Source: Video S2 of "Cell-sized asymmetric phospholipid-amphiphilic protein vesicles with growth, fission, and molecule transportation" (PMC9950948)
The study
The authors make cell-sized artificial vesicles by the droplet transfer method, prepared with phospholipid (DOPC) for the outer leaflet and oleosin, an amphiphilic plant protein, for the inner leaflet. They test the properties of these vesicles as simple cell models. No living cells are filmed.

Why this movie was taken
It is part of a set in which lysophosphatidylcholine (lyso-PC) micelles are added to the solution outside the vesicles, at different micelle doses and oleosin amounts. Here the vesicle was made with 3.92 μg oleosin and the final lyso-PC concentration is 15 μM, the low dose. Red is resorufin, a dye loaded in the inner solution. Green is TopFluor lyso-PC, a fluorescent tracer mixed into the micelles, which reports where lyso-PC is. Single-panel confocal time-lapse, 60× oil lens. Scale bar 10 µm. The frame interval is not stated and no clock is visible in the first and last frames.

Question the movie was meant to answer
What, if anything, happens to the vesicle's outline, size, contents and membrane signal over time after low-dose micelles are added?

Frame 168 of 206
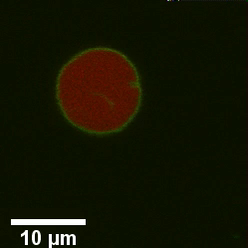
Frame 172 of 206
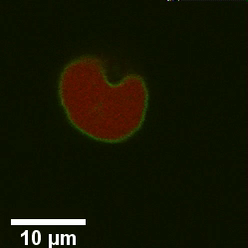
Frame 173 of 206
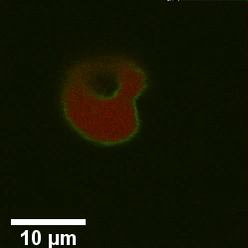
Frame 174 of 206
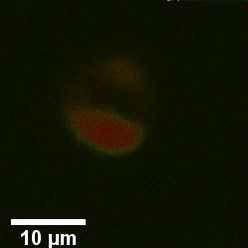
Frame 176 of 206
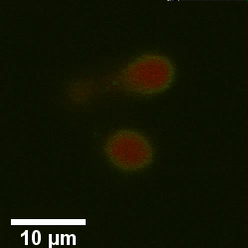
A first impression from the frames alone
Membrane bends inward first, then reverses to outward lobes, although lyso-PC is added only from outside. Seen: labelled ticks and threads point into the lumen from about frame 150 (a notch and a curved thread are clear at 168), and a deep dye-free pocket opens at 172-173. By 176-178 separate outward, dye-filled lobes replace it. Known: a cone-shaped single-tailed lipid inserted into the outer leaflet should favour outward curvature from the start, and lyso-PC crosses phospholipid bilayers slowly. Inference: something reverses the sign early. Candidates are an oleosin inner leaflet that accepts or spreads more readily than the outer one, micelles removing DOPC from the outer leaflet before net insertion wins, solution asymmetry, or water loss. The reversal could mark a switch between two processes with different rates. The notes report the same order in a companion vesicle at higher dose.

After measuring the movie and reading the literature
Artificial vesicle folds inward before it splits outward
In both filmed oleosin-rich artificial vesicles fed a single-tailed lipid from outside, thin membrane threads and dye-free pockets appeared inside first and were gone by the time outward lobes split off; one low-oleosin and one pure lipid vesicle showed no inner threads, and the cause is untested.

What is missing comes first: no z-stack, second label, leaflet quenching, equal-sugar or buffer-only test exists here, so the cause of the sequence is untested. What can be counted is the order of events.

The vesicle carries DOPC outside and oleosin inside, and lyso-PC is added only outside. In lipid vesicles such a lipid stays in the outer leaflet for hours and gives outward budding. Here 2 of 2 high-oleosin vesicles did something else first.

In S2 the outline stays round while rim lyso-PC rises. From frames 157-161 labelled marks appear inside the closed rim, reaching about 3.4 um2 at 171. A cleft and pocket at 172-173 hold red close to the outside level. Dye-filled lobes follow at 176-182. Ticks near 150 are not secure, because aggregates drift past that rim.

S1, at higher dose, shows threads from frame 157 that thicken, gain dark lumens, become pearled, merge to one pocket at 196 and vanish at 197, before outward daughters. Sections through outward arms cannot give pearled dark tubes enclosed by dye. This widening is clear in 1 of 2 vesicles.

Inner threads were found in 0 of 2 comparison vesicles. The pure lipid vesicle is a fair negative, with stronger rim signal; the low-oleosin vesicle stopped just below the onset signal and is not.

So the observation holds, and the interpretation is partly supported. Tube widening fits a weakening inward preference (inference). A true sign change is not shown: spare area alone can give lobes. In S1 the outline grows about 70% without red dilution, which fits flattening; S2 shows no such rise in the confocal plane before the cleft. Green wisps outside at 175-183 and inner material left after budding in Fig S16 speak against complete return of tube membrane. Sucrose inside and glucose outside, or water loss, could supply the inward bias.

The paper displays these structures in Figs 7B, 7C and probably S16, yet text, legend and schemes do not mention an inward phase. Figs S15, S19, S20 and Tables S2-S3 stayed unopened. Nearest other paper opened is PMC10598287; inward nanotubes as area stores are known from abstracts. What remains new is the two in sequence in an oleosin-lined vesicle: a new case of a known kind. Deciding test: fast z-stacks with labelled oleosin and DOPC, the same sugar on both sides, and outer-leaflet quenching before and after opening.

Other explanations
(1) Sugar asymmetry (500 mM sucrose inside, 500 mM glucose outside) gives the inward bias, lyso-PC and oleosin only spare area: 22%. For: inward nanotubes in deflated giant vesicles are known (PMC6081385, abstract). Against: S3 and S4 presumably share the sugars and show none, but may lack spare area. Not excluded. 
(2) Water loss or osmotic mismatch (micelle medium not stated): 12%. For: outline falls about 3% in S2 and S1's falls about 11% at 131-151 just before threads. Against: S3 falls 2304 to 1940 px by frame 71 without threads, though focus may contribute. 
(3) Micelles extract outer DOPC first: 10%. Against: no inward tubes in the DOPC vesicle at 250 uM; not tested on an oleosin-backed leaflet. 
(4) Threads are aggregates, inner vesicles or oil: 7%. For: green aggregates outside and wisps at 175-183. Against: in S1 threads gain dark lumens with red close to outside. 
(5) Sections of outward arms: under 4%. Against: threads lie in dye inside a closed rim; pits match DIC in Fig 7B. The S1 hole at 196 alone could be the dimple of a disc; the pearled tubes at 191-195 could not.

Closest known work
Opened: PMC9950948 (source): displays the inner structures, does not describe or explain the order. Nearest other paper opened: PMC10598287 (passages): LPC inserts in the outer leaflet, does not flip for hours, budding starts near 2 mol%; cites giant-vesicle LPC work. Same: outside LPC, outward end state. Differs: symmetric POPC, no inward phase in the passages read. What is left as new: the inward-then-outward order in oleosin-lined vesicles under one outside feed. 
Abstracts only: PMC6081385 (inward nanotubes on deflation from leaflet asymmetry; no reversal), PMC8564416 (lumenal nanotubes as area store, recruited by tension; no fission), PMC10859933 (opposite osmotic stresses in sequence remodel vesicles), PMC6096984 (light-driven area gain, buds retract). 
No match in searches for oleosin follow-ups or micelle feeding with inward then outward shapes. Review PMC9224789 was found, not opened; Tanaka 2004 on LPC and giant vesicles was seen only in a reference list, so prior description cannot be ruled out.

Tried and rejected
First interior-green measure was positive in S4 (up to 10.6% of pixels); rejected as rim blur after subtracting the median at each depth and viewing the green channel. Otsu on red failed on the scale bar and on S4's bright background; fixed by crop and a red+green mask. Blob values in S2 frames 173-178 and 183 are pocket wall or defocused lobes, not threads; likewise S1 198-200. S1's fall in rim contrast and area at 133-140, as the vesicle moved, may be focus or a real event and was not explained. Rim contrast is not strictly comparable between movies (display gain unknown). A membrane-area budget was not possible: daughters are out of focus. The idea that all tube area returns to the surface was dropped to 'untested' because of wisps outside at 175-183 and retained inner material in Fig S16.

